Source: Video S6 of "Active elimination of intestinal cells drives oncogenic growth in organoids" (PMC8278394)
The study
The authors grow mouse small intestine organoids in 3D gel, mixing wild-type and intestinal cancer cells (clumps combined at a 2:1 wild-type to cancer ratio), and ask how the two populations affect each other within one epithelium.

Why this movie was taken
It is the control-treated half of a pair; the other half received the pan-caspase inhibitor Z-VAD-FMK. Wild-type cells carry membrane-bound tdTomato (magenta). Cancer cells (Villin-CreERT2 Apc fl/fl Kras G12D/WT Trp53 fl/R172H) carry Dendra2 (green). No death or nuclear marker is listed for this movie. Single panel, a 3D reconstruction of confocal stacks (spinning disk, 20x objective, according to the methods). The printed clock runs from 0 h to 40 h over about 23 frames; the exact frame interval is not certain. The scale bar is unlabelled in the frames; the matching figure gives 50 µm.

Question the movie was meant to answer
What happens to the wild-type and cancer cell populations in a mixed organoid over time without the inhibitor?

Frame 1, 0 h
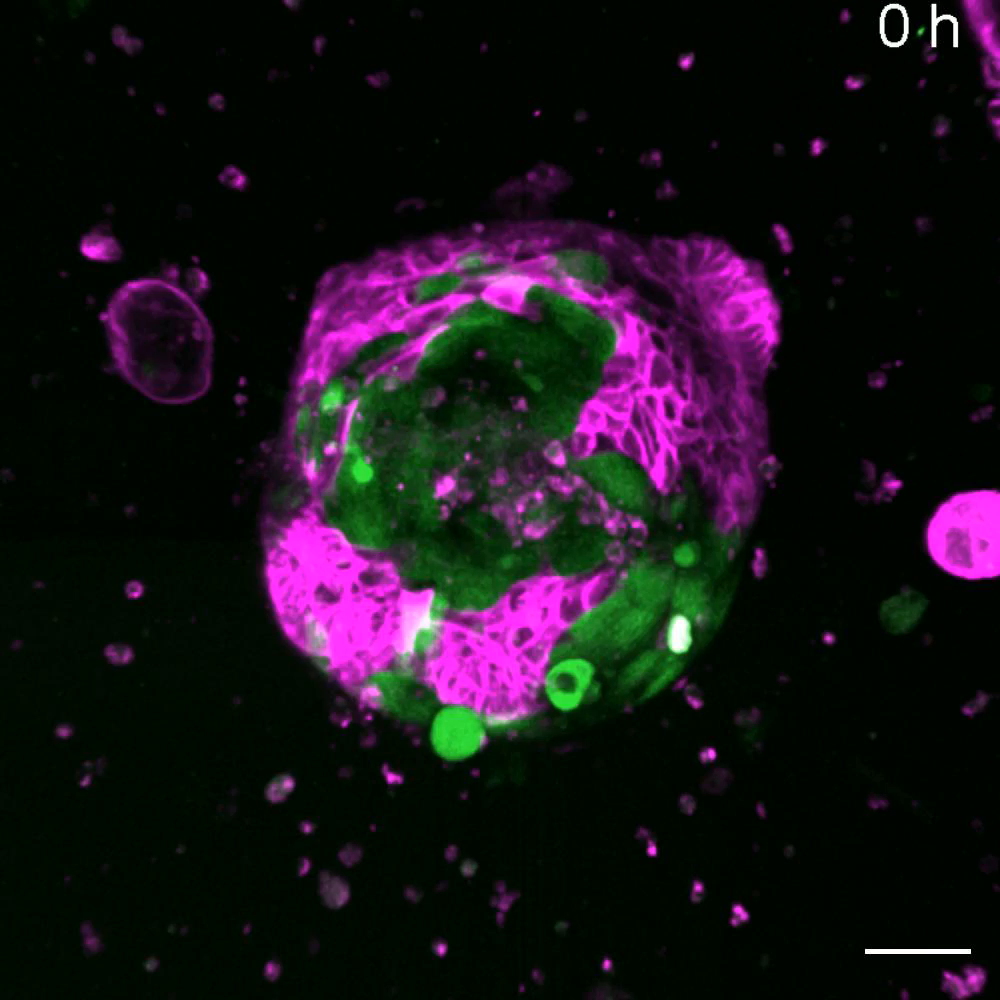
The organoid is a closed, single-layered intestinal epithelium shared by two genotypes, with apical surfaces normally facing the lumen and basal surfaces facing the gel. Membrane tdTomato outlines the wild-type cells and Dendra2 fills the cancer cells. In normal intestine, Wnt-dependent stem cells in crypts replace cells that differentiate and are shed into the lumen. Apc loss makes Wnt signalling independent of that niche, while the Kras and Trp53 mutations favour growth and weaken damage responses. The experiment asks whether contact between the populations changes their balance. This control leaves caspases active, so apoptosis can contribute to any loss.

At the start, both populations hold substantial territory in an organoid roughly 230 µm across. Wild-type cells form cohesive patches with crowded, intact outlines, and one outpocketing of elongated, radially arranged cells resembles a crypt bud. Cancer cells form smooth, continuous sheets between these patches, so long boundaries already exist where the two types meet. Rounded tdTomato-positive fragments over the central region probably represent wild-type cells shed into the lumen, though a projection cannot fix their depth. Their presence means turnover preceded filming, and similar debris throughout the gel may be left from mixing. Neither proves competition or caspase-dependent death; that requires following the patches over time.

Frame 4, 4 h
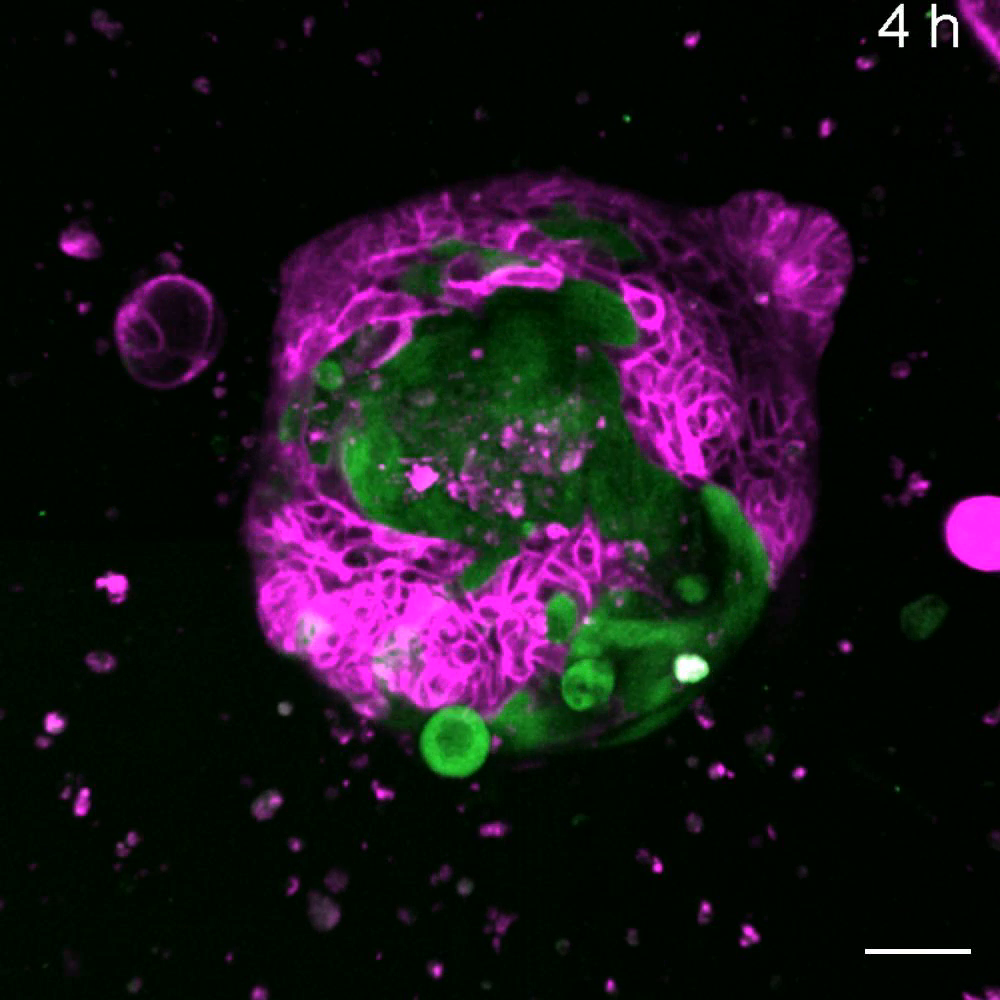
The mixed epithelium expands and rearranges, with neither population clearly losing ground yet. The organoid body widens by about an eighth, from roughly 235 to 265 µm, probably more from luminal fluid secretion and cell spreading than from division, since a 4 h rise is fast for proliferation alone. Visible wild-type and cancer territory both enlarge. The wild-type outpocketing pushes further out and rounds above a clearer neck, strengthening its reading as a crypt bud. Its cells stay tall and radially arranged, as in crypts shaped by apical constriction (PMC11999871).

Cancer cells that appeared as separate lobes now form a more continuous sheet, reaching between two wild-type patches by 1 h. One of those patches tapers to a wedge against a smoother boundary, while wild-type patches elsewhere close the gap between them and form one crowded territory. Such narrowing could reflect compression, but cell migration or tilting of the wall would look similar in projection. Wild-type fragments remain over the centre without an obvious increase, so these frames do not establish elevated wild-type death.

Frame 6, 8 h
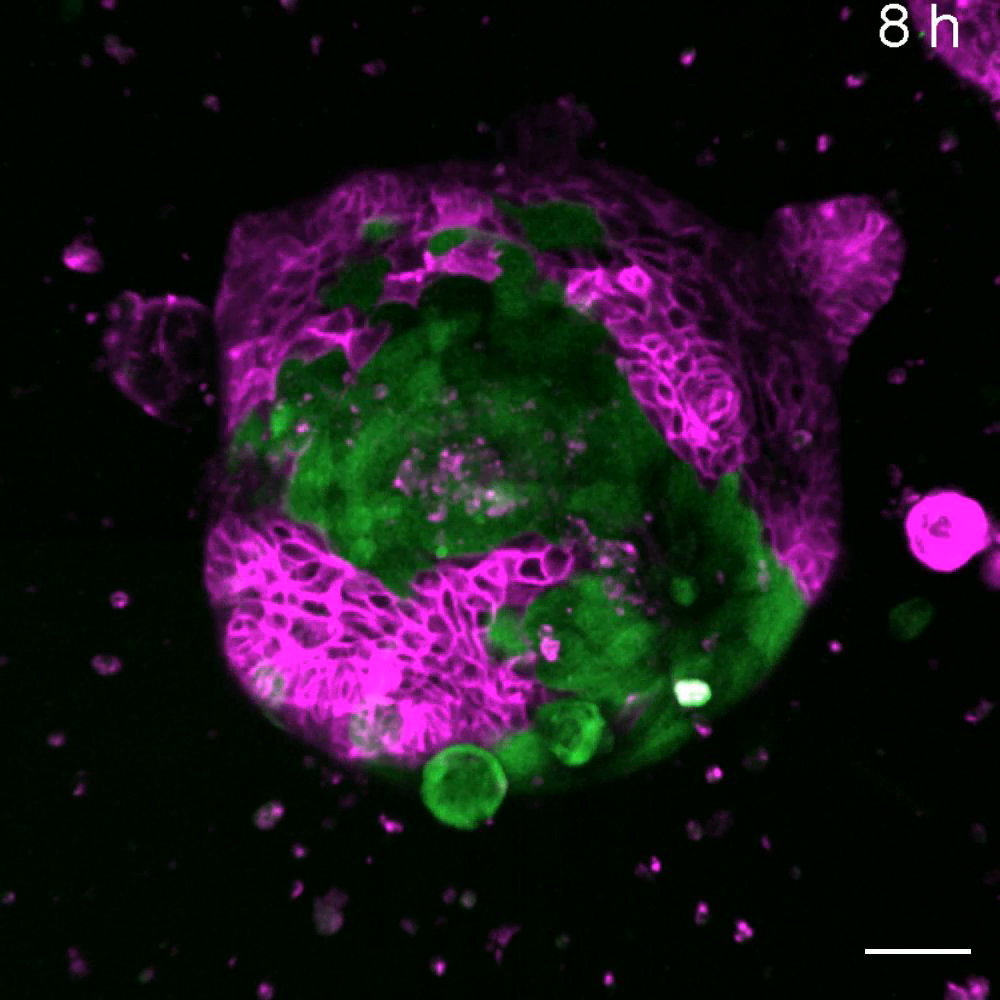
The mixed epithelium keeps inflating while its cancer sheets broaden, squeezing some wild-type territory but not yet clearing it. The organoid widens by slightly more than a tenth, from roughly 265 to 295 µm. Many wild-type cells in the large basal-side patch now show wider, more open outlines, consistent with stretching by luminal pressure, although a change in wall tilt would also open them.

Between the central cancer sheet and the neighbouring cancer lobe, which spreads from a folded band into a broad surface, wild-type cells narrow to a tongue only a few cells wide. Rounded tdTomato fragments lie beyond its tip, and a bright one appears at the lobe's edge by 6 h and persists. Wild-type cells may be dying or being extruded there, but no intact cell is seen breaking up, and some fragments were present earlier. The brightest central fragment is gone by 8 h, so debris also moves or disperses. The crypt-like bud remains intact.

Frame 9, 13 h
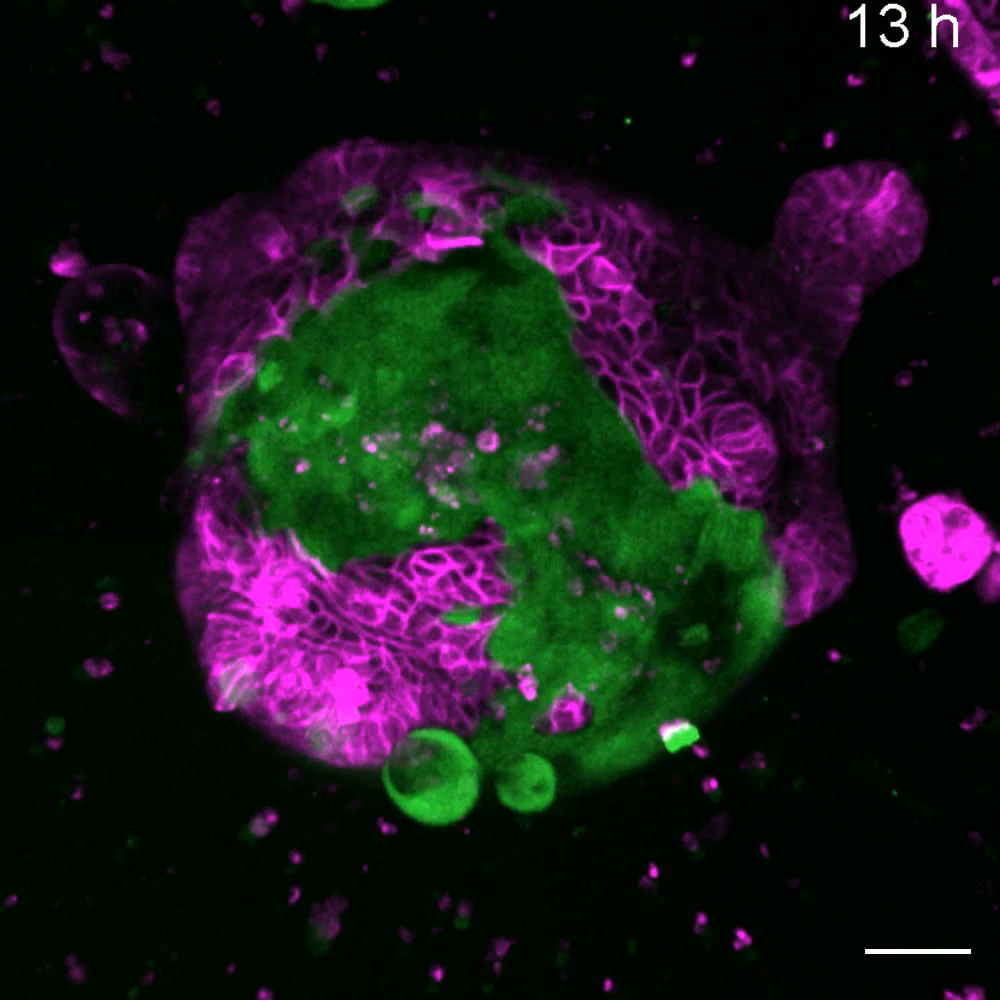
Cancer cells now close into one continuous sheet as the wild-type tongue between them withdraws. The organoid first swells to about 313 µm at 10 h, loses about 20 µm of width by 12 h and regains it by 13 h, so its lumen probably leaked or vented briefly and refilled. The tongue holds its reach until 10 h, then its tip recedes by roughly 30 µm by 13 h. That begins with the shrinkage, so recoil may have started it, but the tip does not return when the organoid refills. Active movement, collapse or loss of cells probably adds to it.

The patch behind goes from open outlines to narrow, aligned cells, as expected under compression, although tilting could contribute. Wild-type cells across the cancer sheet remain open, so local forces fit better than uniform stretch. There, tall wild-type cells form an end-on rosette, probably another crypt. A wild-type sliver within cancer territory rounds into a small, isolated cluster, while a cancer fragment becomes enclosed inside the wild-type patch, so the boundary is not moving as one clean front.

Central fragments persist without a clear surge, so caspase-dependent killing remains unproven. The established crypt-like bud is intact and its neck lengthens, so wild-type decline is not general.

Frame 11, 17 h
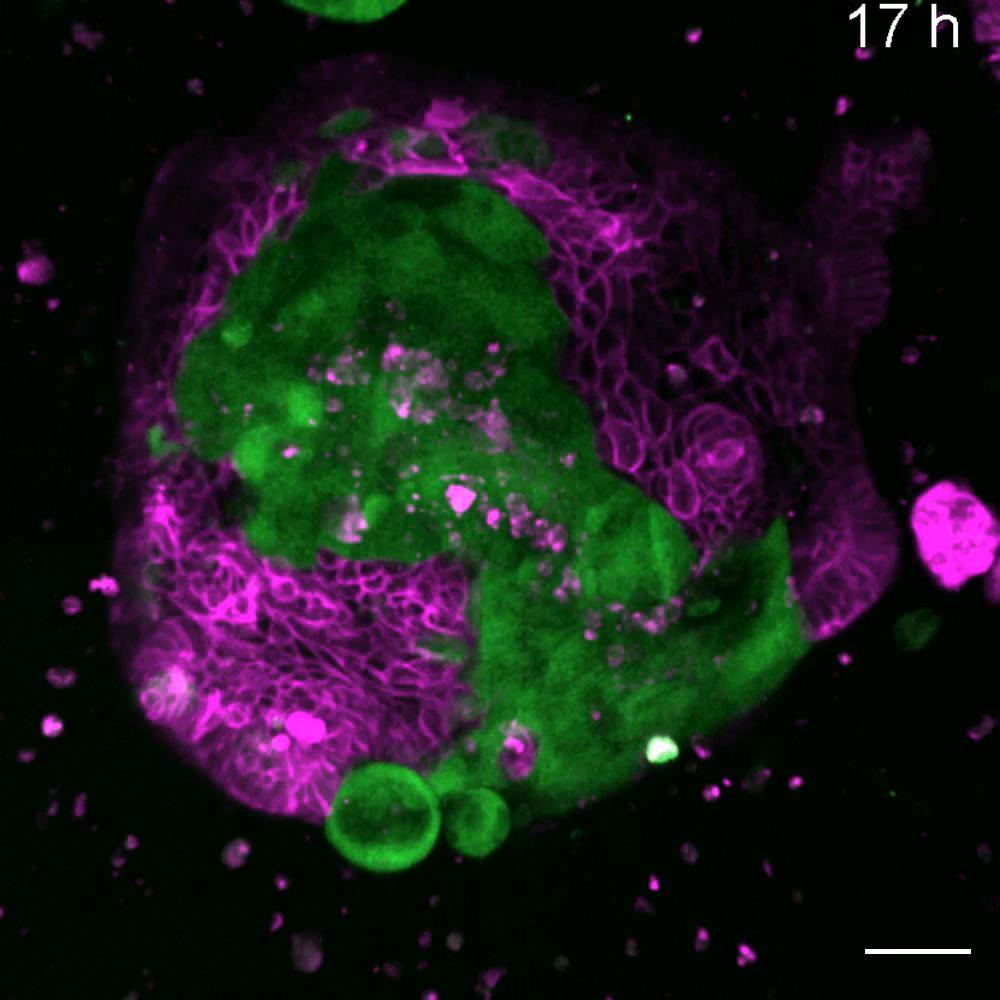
Inflation resumes, mostly after 14 h, and stretches both populations. The organoid widens from about 315 to 370 µm, probably through luminal fluid secretion, and cells in the large wild-type patch open into broader outlines. The patch spreads overall, so its earlier compression was partly reversible and this interval shows no clear net loss of its area.

The boundary still changes: the jagged tongue becomes a blunt corner between two nearly straight edges. Elsewhere, straight borders can come from actomyosin tension or differential adhesion, but neither is labelled here. Larger, brighter tdTomato fragments gather over the cancer sheet, some beside the retracted tip, and their total area rises by more than half after 14 h. Wild-type cells were perhaps extruded or died there, although moved luminal debris remains possible. A thin-walled wild-type cyst that pressed against the organoid at 14 h is gone by 17 h; it may have collapsed, fused or moved out of view.

The wild-type compartment remodels rather than uniformly declining. The established bud lacks its rounded tip at 17 h, most simply because tilt or depth hides it, since crypts that have already budded keep their shape under lumen inflation in other organoids (PMC11999871). A second bud with tall, radial cells enlarges, and the end-on rosette around a bright centre persists.

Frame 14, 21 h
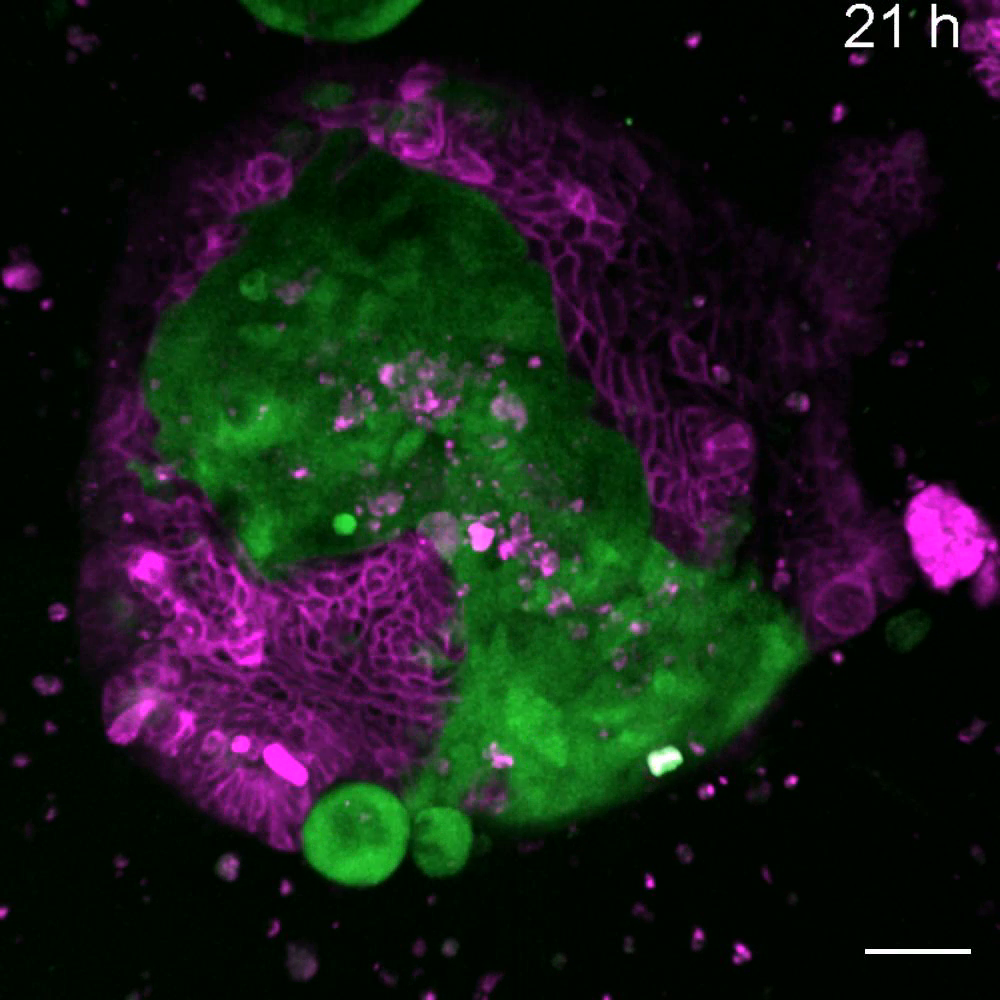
Cancer cells press outward on one front while holding roughly level on the other. Beside the wild-type rosette their edge advances about 20 µm, mostly after 19 h, and the broad wild-type cells there become narrow and align along the border. Local compression fits this pattern better than uniform luminal stretch, since the organoid widens only slightly, although rotation of the wall could contribute. The folded cancer edge nearby flattens into a smooth sheet.

The large wild-type patch persists. Its cells reorganize from crowded to ordered rows, and a tall, radial palisade sharpens at its outer edge, consistent with crypt-like tissue. At 18 h a hazy, rounded tdTomato body straddles the patch's border; by 19 h none overlaps it, and two pale, swollen bodies, each with a bright remnant, lie just beyond. This is a good candidate for wild-type extrusion: extruding wild-type cells in another mixed organoid swell into similar pale spheres. The hour between frames leaves the identity of the bodies uncertain, and caspase activity is not reported. A compact Dendra2 body at 21 h suggests cancer cells are also shed.

The established bud shows its whole rounded tip at 18 h, then appears truncated again at 19 and 21 h, as expected when its tip moves in and out of the imaged depth. Fading of the second bud needs the same caution.

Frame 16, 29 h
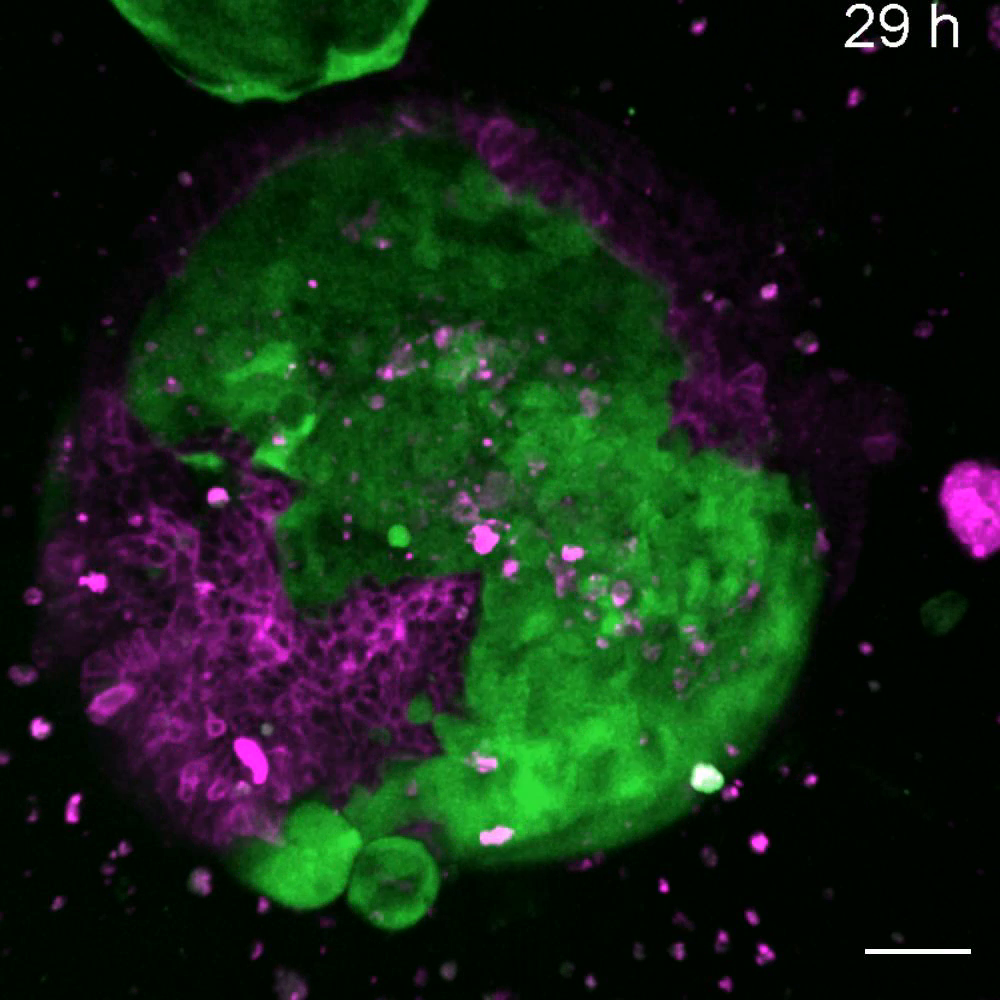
The balance now shifts visibly toward cancer cells, which spread while the organoid itself barely grows. Across its upper half the cancer sheet widens from about 185 to 255 µm, and its visible area rises by nearly a third, whereas the organoid body stays close to 380 to 390 µm wide, so shared inflation cannot explain the gain. The front nearest the wild-type rosette advances by 24 h and then slows; farther along, most movement comes after 24 h. The wild-type strip between border and rosette roughly halves in width by 24 h, and the rosette has lost its clear radial order by 29 h, consistent with continuing compression, cell loss or a change in depth.

Beyond it, the established bud fades by 24 h and is unrecognizable by 29 h as the organoid rounds up. Wild-type cells there may be lost or pulled into the wall, but tilting or depth remains possible because this bud vanished and returned before.

The large wild-type patch persists, although its ordered rows and outer palisade become crowded and irregular. A cancer bulge indents it at 24 h, then its corner sharpens again, showing local give-and-take. The hollow cancer cyst pressed against the patch loses its visible lumen and deforms by 29 h. Luminal fragments do not surge, so caspase-dependent loss remains undemonstrated.

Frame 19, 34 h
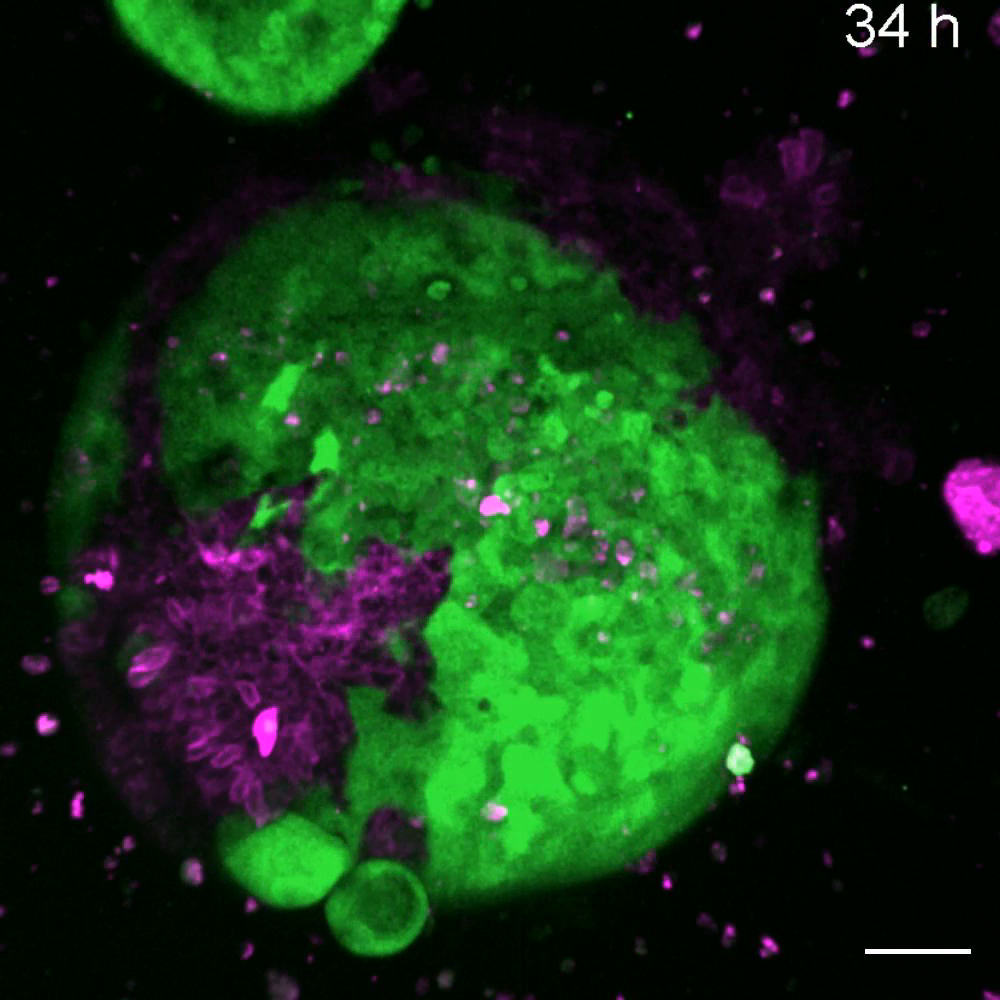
Cancer cells close over a wild-type bay and wedge into the large wild-type patch as the organoid rolls. Surface bodies on the patch shift 10 to 20 µm toward the organoid's centre after 30 h. The cancer sheet's upper edge draws in about 25 µm, but its lower edge moves out about 15 µm and the width holds near 370 µm. This fits rotation and displacement better than a large loss of luminal fluid, though slight deflation is possible. The cancer sheet becomes brighter and patchier, as expected if its cells thicken. The neighbouring cancer organoid does lose its dark lumen, with a pointed tip and nearby Dendra2 fragments at 33 h, suggesting its wall burst.

The bay where the rosette had been, between two cancer fronts, is covered by cancer cells at 33 h. A new cancer tongue, about 50 µm long, drives into the patch's lower flank and leaves a narrow wild-type spur that still encloses a few cancer cells. The patch loses nearly a fifth of its visible area although rolling turns it more face-on, so its cells are being compressed, displaced or lost. Along its far flank another cancer sheet, thin at 30 h, widens to about 40 µm, partly because it turns into view. Luminal fragments still do not surge.

A bud of tall, radial wild-type cells is visible again by 30 h and persists at 34 h. That is too abrupt for new growth, so the bud unrecognizable at 29 h was probably out of view.

